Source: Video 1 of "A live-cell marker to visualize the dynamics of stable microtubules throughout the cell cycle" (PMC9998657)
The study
The authors build a fluorescent probe, StableMARK, from human Kinesin-1 (residues 1-560) with the G234A rigor mutation, which makes the motor unbind very slowly from microtubules, fused to two copies of mNeonGreen. They test whether it can serve as a live-cell marker for long-lived microtubules.

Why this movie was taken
It is the whole-cell overview of the probe in living cells. U2OS cells were transiently co-transfected with StableMARK and mCherry-tubulin, which reports total tubulin; no drug is mentioned. Two panels show the same field in inverted contrast (dark = signal). They are not labelled; from their appearance and the order in the caption, left is taken to be StableMARK and right mCherry-tubulin. Spinning-disk confocal, 60x objective, 37°C, one frame every 1.5 s for 3 min; the printed clock is min:s. Playback is 30x sped up. No scale bar is visible in the frames supplied.

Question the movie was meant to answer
Where in the cell is the probe found relative to the total microtubule network, and how do the structures in each channel behave over minutes?

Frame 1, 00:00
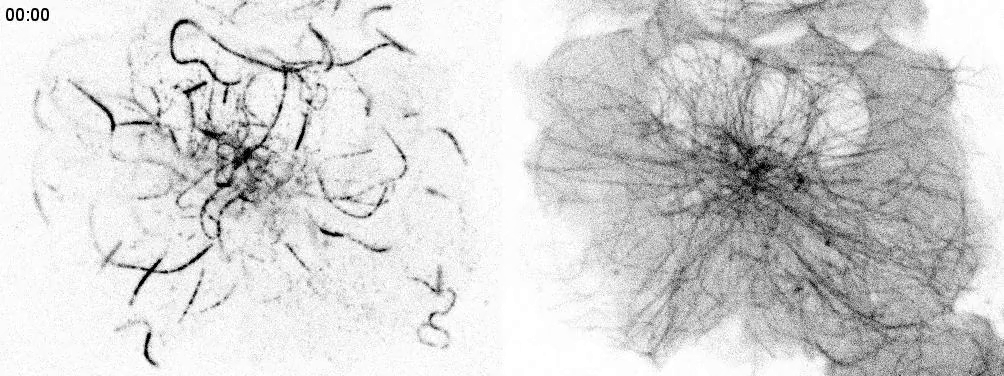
This U2OS cell maintains two microtubule populations that tubulin alone cannot tell apart. Most microtubules in such cells grow and shrink at their plus ends within minutes, exchanging subunits with a soluble tubulin pool; a minority persist far longer, usually carry acetylated or detyrosinated tubulin, and in other work serve as preferred Kinesin-1 tracks. StableMARK exploits that preference: its rigor motor binds the lattice but barely lets go, so it decorates rather than walks.

At the start, mCherry-tubulin shows a dense array radiating from a hub beside the nucleus, probably the centrosome and Golgi region, to the cell margins. Soluble tubulin fills the cytoplasm but is excluded from the pale rounded areas, likely a lobed nucleus or two nuclei, with microtubules passing over or under them. StableMARK labels only a sparse subset: curved, looped and hairpin filaments, crowded around the hub, with some isolated segments further out. Many are beaded or end abruptly, suggesting uneven binding along the lattice, short microtubules, or filaments leaving the focal plane. The darkest stretches may be bundles or simply more densely decorated.

One frame shows selectivity, not longevity. The test is whether these filaments persist while the wider network turns over, bearing in mind that abundant rigor kinesin can itself stabilise or bundle microtubules.

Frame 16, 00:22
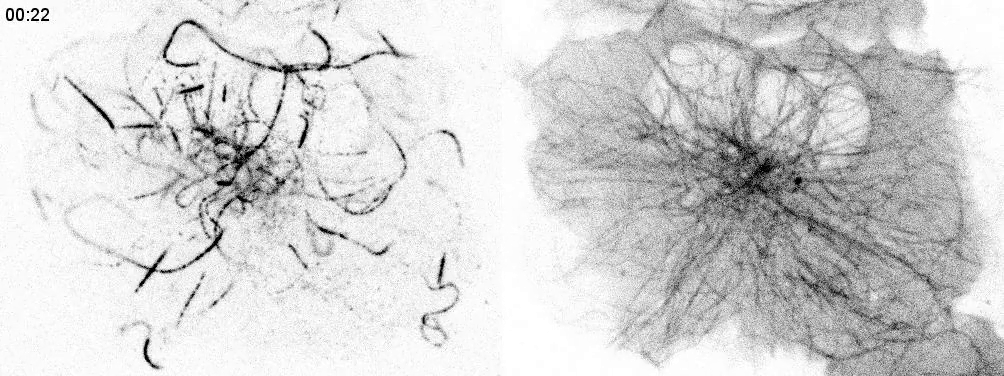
Over these 22 seconds, most of the StableMARK-decorated microtubules persist, but they are not rigidly held. The long curved filaments, the crossed pair and the isolated loops near the cell edge remain recognisable while they bend and shift. The clearest remodelling is in the large hairpin by the nucleus: its loop moves slightly outward as its tail straightens and withdraws from over the nucleus. The long arm beyond the loop keeps its speckled decoration in place meanwhile, so the filament is not sliding lengthwise as a whole. The tail is probably being drawn into the loop, shortening from its free end, or both. By contrast, a short decorated piece at the cell's flank appears to travel nearly end-on toward the hub, slowly until about 00:09 and then faster, reaching the hub's outskirts by 00:18. That favours motor-driven transport of an intact filament, since the rigor probe itself cannot walk.

In mCherry-tubulin, the hub stays put while the fine fibres around it, most visibly over the nucleus, change arrangement. Their density prevents separating growth and shrinkage from movement. So the labelled subset is persistent yet mobile, and 22 seconds is too short to prove that it is long-lived.

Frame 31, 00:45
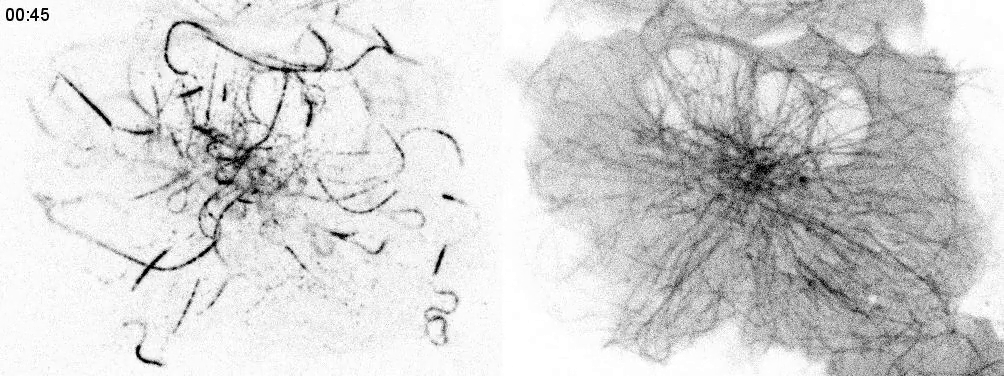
StableMARK-decorated microtubules keep being moved and bent while mostly staying intact. The clearest case lies beside the nucleus, where two labelled microtubules start side by side along one arc. One peels away bend-first, swings outward as a loop, and by 00:45 is a separate hairpin nearer the cell edge, while its partner stays put. They were therefore not permanently locked together, so the probe is not irreversibly bundling this pair. Motors pulling or pushing on part of a filament could produce this, as could cytoplasmic flow.

Elsewhere, the thick rod beside the nucleus shifts and briefly kinks, a sign of compression, and the tangle at the flank coils more tightly. On the opposite side, the broad loop is drawn outward until its rounded turn becomes a tight bend beside a short filament at the margin, as if pulled or pushed there by motors. The short segment that sharpens near the edge was blurred beforehand, so it probably entered focus rather than polymerised.

mCherry-tubulin fibres also rearrange around a stable hub, but their density still hides individual turnover. Many labelled filaments have now survived 45 seconds, which supports persistence without establishing long lifetimes.

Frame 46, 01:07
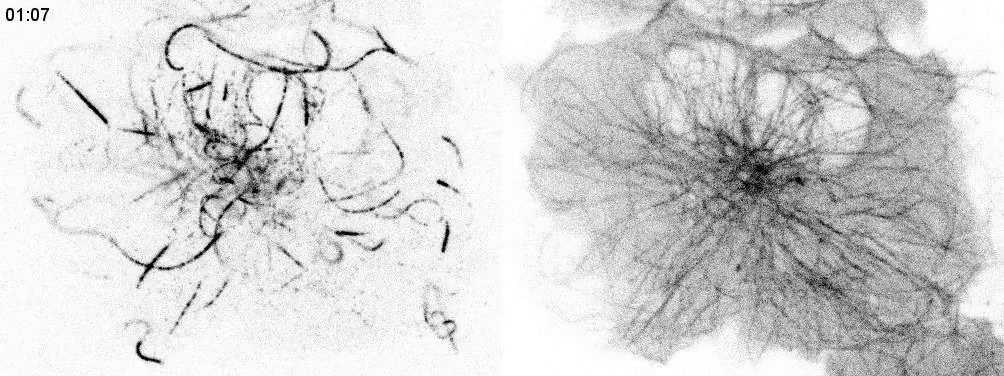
StableMARK-decorated microtubules mostly persist past the one-minute mark, but this interval shows a rapid partial loss. In the broad arc near the cell margin, the faint tail facing the nucleus is still present at 00:58 and gone by about 01:04, its end receding outward until only a short outer piece remains. Its densest patch barely moves meanwhile, so simple lengthwise sliding fits poorly. Rapid depolymerisation from that end is plausible, which would mean decoration does not make a filament permanent, though the tail could also have tilted out of focus or lost probe.

Elsewhere, force reshapes intact filaments. One of two parallel filaments toward the cell edge buckles sharply at 00:48 and is nearly straight again by about 00:58, as an elastic rod would. The long diagonal microtubule running from the hub side to the cell's flank bows into an S by 01:04 while its inner bend holds position, as expected if motors compress a filament anchored part-way. The marginal hairpin shifts outward, crosses its own arms and reopens, while the nearby rod pivots. The filament bordering the nucleus looks longer, probably because more of it entered focus.

mCherry-tubulin fibres keep rearranging around the fixed hub, still too densely to score turnover.

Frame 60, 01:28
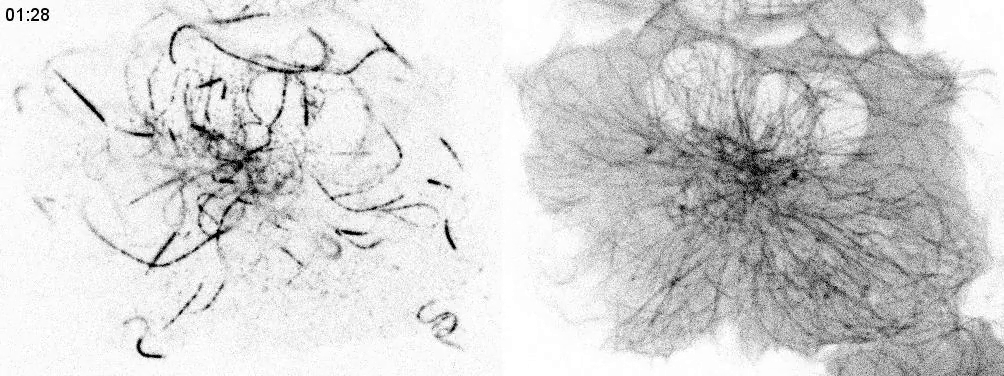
StableMARK-decorated microtubules keep storing and releasing bending strain. The S-shaped filament at the cell's flank holds its double bend until about 01:16, then within a few seconds its outer stretch swings round into a single smooth arc. That fits sudden loss of an outer attachment or of the compressive force, followed by elastic recoil. A faint piece stays behind at the margin, so breakage is possible, but it could be a separate microtubule. The thick rod crossing this filament meanwhile slides end-on toward the hub by about a third of its own length, until its outer end sits at the crossing. Its length does not change, so an intact microtubule or bundle is being moved, probably by motors, and the crossing does not lock it.

Near the hub, the long filament descending beside the nucleus keeps its smooth course until about 01:25, then kinks sharply by 01:28, probably buckled by motors. The marginal hairpin has opened into two diverging arms, and the flank tangle, after tightening, spreads into an S.

In mCherry-tubulin the hub keeps its position and extent, while a few small dense bodies become distinct around it by 01:28; their identity is unclear and individual turnover remains unresolved.

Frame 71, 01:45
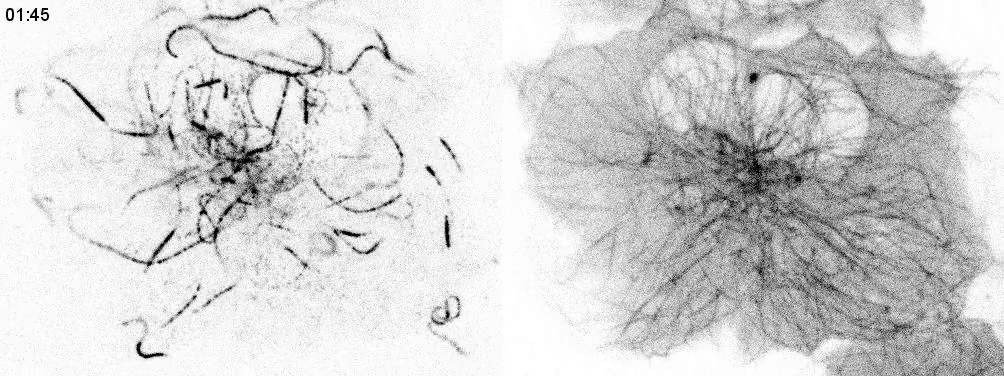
StableMARK-decorated microtubules continue to be pushed, pulled and re-coiled without wholesale loss. The filament that kinked beside the nucleus becomes a nearly straight run ending in a sharp corner near the hub by about 01:39, so its buckle was elastic and reversible; tension or release of compression could explain this. At the flank, the tangle that had spread into an S coils back into compact loops, as expected if motors keep feeding length against a held end. Nearby short rods pivot while remaining intact. The hairpin's diverging outer arms draw into a small loop by 01:34, which then contracts and fades, leaving a shorter hook: retraction, depolymerisation or defocus are all possible.

In mCherry-tubulin, a compact spot emerges between the nuclear lobes and persists without a comparable StableMARK focus. It may be a tubulin-rich body entering focus, but its identity is unclear. The surrounding fibres still rearrange, with individual turnover unresolved.

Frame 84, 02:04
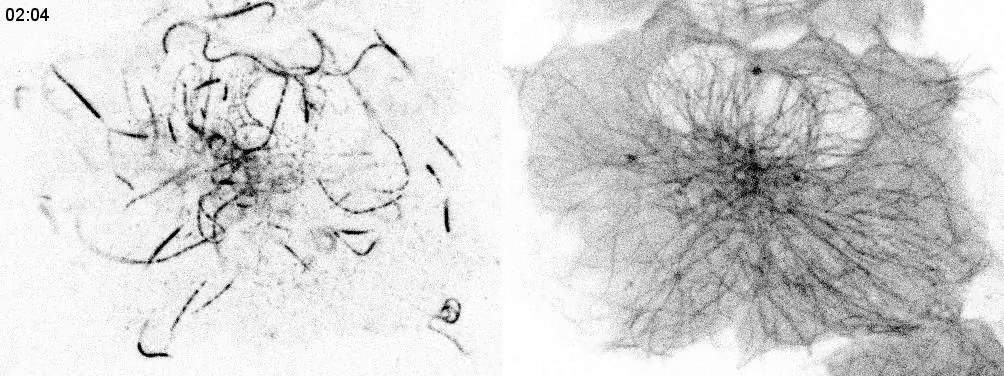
Two minutes in, StableMARK-decorated microtubules are still being bent by local forces, and one appears to break. On the far side of the nucleus, the arm by which the long arc returns toward the hub buckles at about 01:47, and by 01:50 a gap has opened in it. A short stub stays crossing its neighbour while the outer part curls free, then straightens and bends again. Breakage at the buckle fits best: in other cells, microtubules occasionally break where curvature is high (PMC13159159). Defocus or probe loss at that spot cannot be excluded.

The hooked filament bordering the nucleus develops a sharp kink at the neck of its hook by 01:51, then its long arm buckles into an S by 01:58. Its junction with the descending filament barely moves, so motors probably pushed slack against a restrained point. A short, densely decorated piece appears beside the hub's outer flank between 01:51 and 01:52 and stays; arrival or entry into focus is likelier than such rapid assembly.

The flank tangle coils into a still tighter ring, and small rings become distinct near the hub from about 01:58. The marginal hook loses its curled end between 01:48 and 01:54.

In mCherry-tubulin, a small dense body creeps away from the hub, suggesting transport along or with microtubules; its identity is unknown.

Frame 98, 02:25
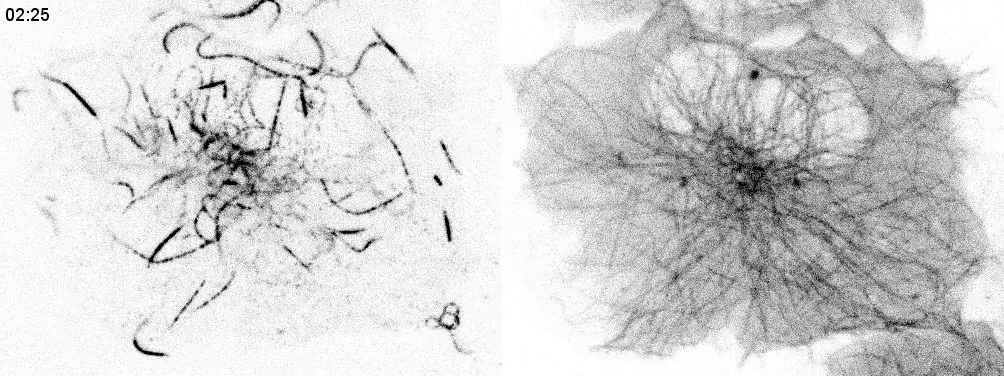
StableMARK-decorated microtubules are releasing some bends while tightening others. The S-shaped buckle in the long arm of the hooked filament beside the nucleus relaxes into a smooth slope by about 02:12, consistent with elastic recoil. The kink at the neck of its hook does the opposite, folding into a tight cusp crossed only by faint decoration. The two sides may therefore have fractured there, or the turn may dip out of focus. Meanwhile the descending filament straightens above an increasingly abrupt bend near the hub, and the long arc's free stretch alternately straightens and rounds, as if pushed intermittently. The flank ring opens into several adjoining loops.

The broad arc crossing a thick rod loses more of its outer arm, mostly after 02:15, while the crossing stays fixed. End depolymerisation, probe loss or defocus are possible; a fixed crossing alone does not rule out sliding past it. At about 02:25, a decorated piece that had lain end-to-end with the diagonal rod on the outer flank loses that contact and begins to swing. The two short rods over the nucleus meet at a right angle by 02:25, so they may be parts of one bent microtubule, or simply touching.

mCherry-tubulin keeps its hub, but the outward-moving body fades, so its transport cannot be followed further.

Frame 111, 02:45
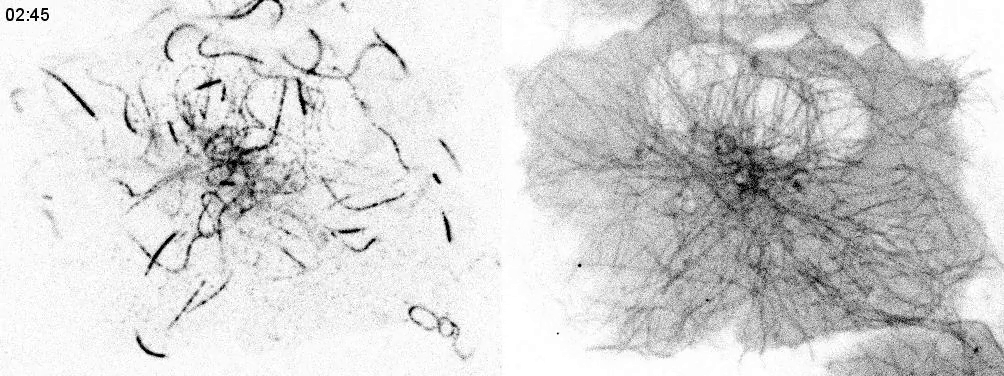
StableMARK-decorated microtubules are again buckling under local forces, and another loses part of its length. Beside the nucleus, the hooked filament's long arm runs to its junction until about 02:36; by 02:40 the last stretch is gone and the arm ends short of it, while its hook has not moved. A thinner, separate filament is left at the junction. Breakage near the junction or very fast end depolymerisation fits better than sliding, though probe loss or defocus is possible.

Beside the thick rod, the inner arm of the broad arc stays nearly straight until about 02:28, sags, then deepens into a U by 02:45, probably as motors push in slack. The rod slides outward a little, and the arc's faint outer arm still crosses it, now inward of its end, so the contact shifts without being lost.

The long arc goes wavy after about 02:40 and by 02:45 its outer stretch is pale and blurred; tilting out of focus explains this as well as a break. The decorated piece on the outer flank swings by roughly a right angle by 02:31 and ends up standing across its old line. The flank tangle unwinds into two open loops, one enlarging steadily, and the two short rods over the nucleus now show a gap.

mCherry-tubulin shows a ring beside the hub roughly matching a StableMARK ring, supporting a coiled microtubule there. The dense body between the nuclear lobes fades.

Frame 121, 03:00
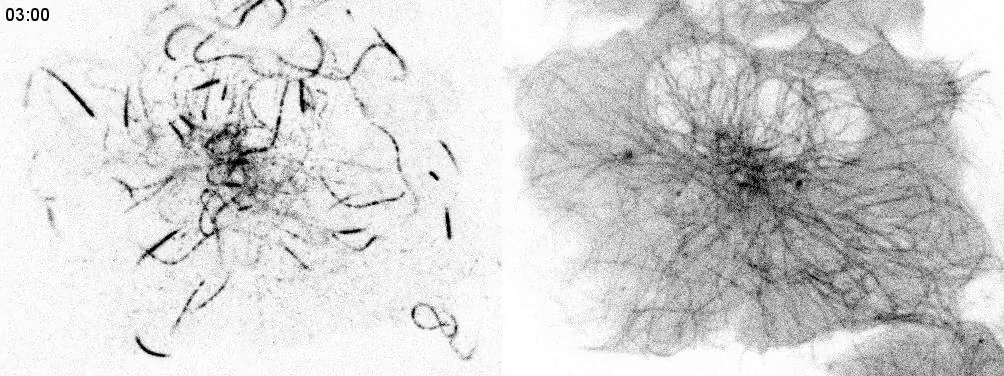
StableMARK-decorated microtubules end the movie still bending and recovering without wholesale loss. The broad arc's U stays deep until about 02:52, then relaxes into a shallow sweep as the thick rod beside it swings flatter, consistent with elastic release; its faint outer arm still crosses the rod, so a lasting contact remains possible. The long arc's pale outer stretch is traceable again from 02:48 as a wavy line ending in a curve, so it had more likely left focus than snapped there. At the flank, the larger loop is squeezed into angular corners at 02:48–02:49 and rounds out again by 02:52, probably after transient motor pushing.

In mCherry-tubulin, a dense body on the hub's outer side moves outward until about 02:52 and then nearly stalls. It may be the one that faded earlier. Some fibres toward the flank also curl without obvious StableMARK signal, so strong bending may not require the probe.

Over three minutes, the probe marks a sparse, persistent yet mobile subset, some members of which lose length. Their true lifetimes, and whether the probe prolongs them, need longer tracking and low-expression controls, because turnover of the wider network was never resolved here.

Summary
Microtubules in this U2OS cell form a dense array around a hub beside the nucleus, probably the centrosome and Golgi region. The rigor-kinesin probe StableMARK should bind the lattice without walking, so movement of decorated filaments reflects forces acting on the microtubules themselves. From 00:00 it marks a sparse, often curled subset, and many members remain recognisable at 03:00. They slide, bend and recoil: paired filaments separate by 00:45, an S-shaped filament springs into an arc after about 01:16, a thick rod slides toward the hub without changing length between 01:07 and 01:28, and the hooked perinuclear filament buckles by 01:58 and relaxes by 02:12. Motors acting on partly restrained filaments probably cause this. Some decorated lengths disappear within seconds: a marginal arc's tail between 00:58 and 01:04, the middle of the long arc's return arm at about 01:50, just after it buckled, and the inner end of the hooked filament between 02:36 and 02:40. The broad arc's outer arm is lost more gradually by 02:25. mCherry-tubulin keeps its hub while surrounding fibres rearrange.

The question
Partly. If the left panel is StableMARK, location is clear: at 00:00, and in every later frame shown, the probe occupies a small subset of the tubulin network, crowded near the hub with isolated filaments and short rods further out. Its diffuse signal is low, whereas tubulin also fills the cytoplasm. Comparing 00:00, 00:45, 01:45 and 03:00 shows that many decorated filaments persist while bending and moving, and that a few lose part of their length. The tubulin array persists as a whole and rearranges, but it is too dense to score individual growth or shrinkage. Contrast appears equalised frame by frame, so slow overall loss of probe or tubulin signal cannot be judged. The movie therefore does not show that decorated microtubules outlive the rest, or whether the probe itself stabilises them.

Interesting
First, densely decorated short rods lie near the margin with no visible link to the hub; one persists from 00:45 to 03:00. They could be severed or released microtubules, or small bundles. Persistence is fairly certain, origin is not. Volumetric imaging, electron microscopy and katanin or spastin depletion would help.

Second, the long arc's return arm buckles at about 01:47 and shows a gap by 01:50, leaving a stub that stays to the end. Mechanical breakage could therefore both shorten decorated microtubules and create free pieces. In other work, motor-driven buckling breaks microtubules in vitro, and breaks in cells are rare and fall at high curvature (PMC13159159). I am fairly confident of the gap, moderately of breakage. Faster z-stacks, end-binding protein imaging and photobleached lattice marks could separate breakage from depolymerisation, probe loss and defocus.

Third, the flank filament repeatedly coils and opens, and by 03:00 some tubulin fibres curl without obvious StableMARK. Bending is clear; probe-independent motor forcing is a guess. Low-expression and probe-free cells, with acute kinesin-1 or dynein inhibition, would test it.

